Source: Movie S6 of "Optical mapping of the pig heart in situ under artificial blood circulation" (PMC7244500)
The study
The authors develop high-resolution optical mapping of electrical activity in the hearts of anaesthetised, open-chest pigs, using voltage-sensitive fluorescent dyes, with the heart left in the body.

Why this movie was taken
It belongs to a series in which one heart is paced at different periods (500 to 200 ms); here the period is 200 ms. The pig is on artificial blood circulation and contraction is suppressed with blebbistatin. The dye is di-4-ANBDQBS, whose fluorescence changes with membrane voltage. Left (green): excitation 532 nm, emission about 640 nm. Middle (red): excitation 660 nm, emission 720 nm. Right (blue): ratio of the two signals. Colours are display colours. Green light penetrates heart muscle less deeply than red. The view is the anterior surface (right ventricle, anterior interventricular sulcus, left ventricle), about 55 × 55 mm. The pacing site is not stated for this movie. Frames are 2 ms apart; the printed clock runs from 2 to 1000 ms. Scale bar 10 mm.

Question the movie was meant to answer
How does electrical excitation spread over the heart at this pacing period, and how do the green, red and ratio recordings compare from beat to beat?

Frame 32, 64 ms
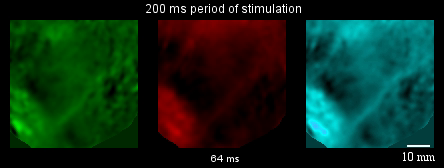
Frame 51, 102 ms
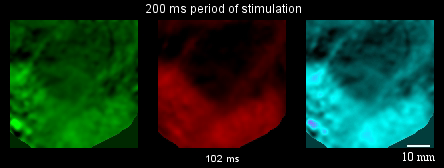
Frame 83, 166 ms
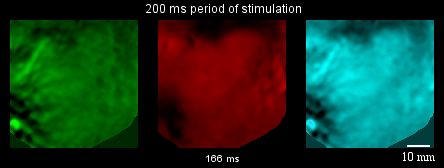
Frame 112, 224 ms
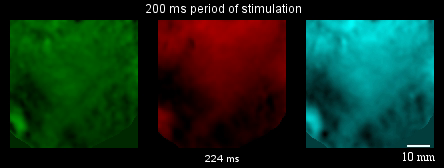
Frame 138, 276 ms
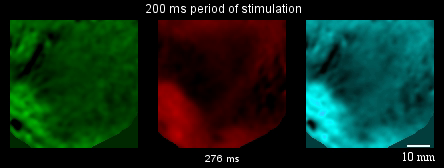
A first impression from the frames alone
A two-state optical rhythm of about 460 ms runs beneath the 200 ms paced rhythm and imitates alternans. Frames: the corner spot turns bright near 20, 478 and 940 ms and dark near 222 and 682 ms. It is therefore bright for about 200 ms and dark for about 255 ms in each cycle of about 460 ms, while red follows each paced action potential there. Beats 1, 3 and partly 5 look bright and beats 2 and 4 dark, so five beats could easily be read as 2:1 alternans. The transitions slip relative to the stimulus, as 460 ms predicts and 400 ms does not. Established: true 2:1 alternans would repeat at 400 ms. Inference: a second periodic driver, such as dissociated atrial contraction or pulsatile pump flow, moves or refills this tissue. The ratio does not remove it, which matters for alternans mapping in situ.

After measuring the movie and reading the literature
A slower hidden rhythm imitates beat-to-beat alternation
In a pig heart paced every 200 or 250 ms, the green-light recordings carry a second rhythm of about 460 ms, probably tissue motion or blood filling and not voltage, which over four or five beats can look like true alternation of strong and weak heartbeats.

No atrial, pump or pressure signal accompanies these movies, so the driver below is inferred. The supplementary figure with the published traces (S2) could not be displayed.

The heart is paced every 200 ms, yet the right ventricular corner in green follows another clock. It switches up at 18, 476 and 938 ms and down at 222 and 684 ms: bright for about 206 ms, dark for 254 ms. Ninety-eight per cent of green variance there is not locked to pacing, 97% in the ratio and 2% in red. The first reader's numbers hold.

Two corrections. The rhythm is not confined to the corner: 460 ms fits better than 400 ms at 791 of 880 green sites, and red carries it in the upper left. And the two-state look is partly a signal hitting floor and ceiling. Bright and dark ridges along vessels, with opposite signs millimetres apart, suggest motion or blood filling (inference).

At 250 ms the rhythm returns, with 460 better than 500 ms at 836 of 877 green sites. True alternans must scale with pacing; synthetic alternans was recovered at twice the period in five of six regions, less well in the sixth. So the free rhythm is seen in two of five movies of one heart. At 400 ms the signal is locked, at 300 ms mostly, which a constant pump should not do but captured atria could. Against the atria: the 500 ms movie does not fit one 460 ms clock, Fig. 4a shows a spontaneous cycle near 1 s in an unidentified heart, and no atrial action potential could be separated. I put atria at 0.5, pump at 0.25.

The paper reports alternans in green at 250-200 ms in left ventricular epicardium, absent in red, and concludes that ratiometry can hide it. Here 136 of 168 left ventricular green sites at 200 ms and 166 of 168 at 250 ms favour 460 ms, and diastolic level shifts too. But only 53% of left ventricular pixels at 200 ms have their own best period near 460, and at 250 ms 88% alternate strictly over four beats. Red at 250 ms cannot separate 460 from 500 ms. A smaller true alternans remains possible.

Motion defeating ratiometry is known. What is left as new is a non-paced rhythm near twice the pacing period imitating alternans; I found no earlier report. An atrial electrogram, pump phase and recordings of several seconds would settle it.

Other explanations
1. Roller-pump pulsation (about 0.25). For: COBE peristaltic pumps used; about 130 pulses/min is plausible (inference); no need for a fast sinus rate. Against: a constant-speed pump should run free at 400 ms; the signal repeats at 400-402 ms with r 0.997-0.999 and at 460 with r 0.46-0.50. Pump speed may differ between recordings.
2. True 2:1 AP or Ca alternans of the epicardial layer, the paper's reading (about 0.12 as the main cause; a minor part not excluded). For: S5 LV alternates strictly in 88% of pixels over four beats; 500 ms pooled R2 is still 0.53. Against: LV green 136 of 168 (S6) and 166 of 168 (S5) sites favour 460 ms; mixed sign; diastolic shift.
3. Retrograde Wenckebach capture of the atria (about 0.05). Predicts unequal 400/600 ms intervals; the three measured were 458-462 ms.
4. Residual ventricular contraction (about 0.05). Explains locked motion at 300-400 ms, not 460 ms at 200 and 250 ms.
5. Copied frames, codec, clipping: rejected as cause; clipping shapes only the flat two-state look.

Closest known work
Nearest opened: PMC10952556 (passages), a review of contracting-heart mapping: ratiometry alone cannot correct motion between regions and gives wrong action potentials where dispersion is steep, e.g. discordant alternans. Same: ratio fails under motion. Left as new: an independent, non-paced rhythm near twice the pacing period that imitates alternans.
PMC7244500 (source, opened): same movies, read as layer-specific alternans.
PMC7698624 (same group's review, passages): repeats that the ratio may hide alternans; no second rhythm in the passages found.
Abstracts only: PMC13370694, PMC7264405, PMC6224482 (motion correction); PMC10012998, PMC3630331 (true alternans in large hearts). Searches on pseudo-alternans, atrioventricular dissociation and ventriculoatrial conduction found no match; openly licensed papers only.

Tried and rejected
Exact 400 ms (S6) or 500 ms (S5) repetition as main green component: rejected, with a positive control (weaker, 61%, in one of six regions). Corner-only effect: rejected. Copied or spliced beats: rejected. One exact clock through all movies: rejected. Atrial action potential in upper-left red: not found. First 400 ms comparison gave that model fewer terms; redone with equal terms. In S5 the upper-left lag correlation, which includes the paced signal, peaked at 500 ms (r 0.85) and not 460 (0.56); the period fit that removes pacing gave 452 ms. A 13-20 Hz ripple was not pursued.

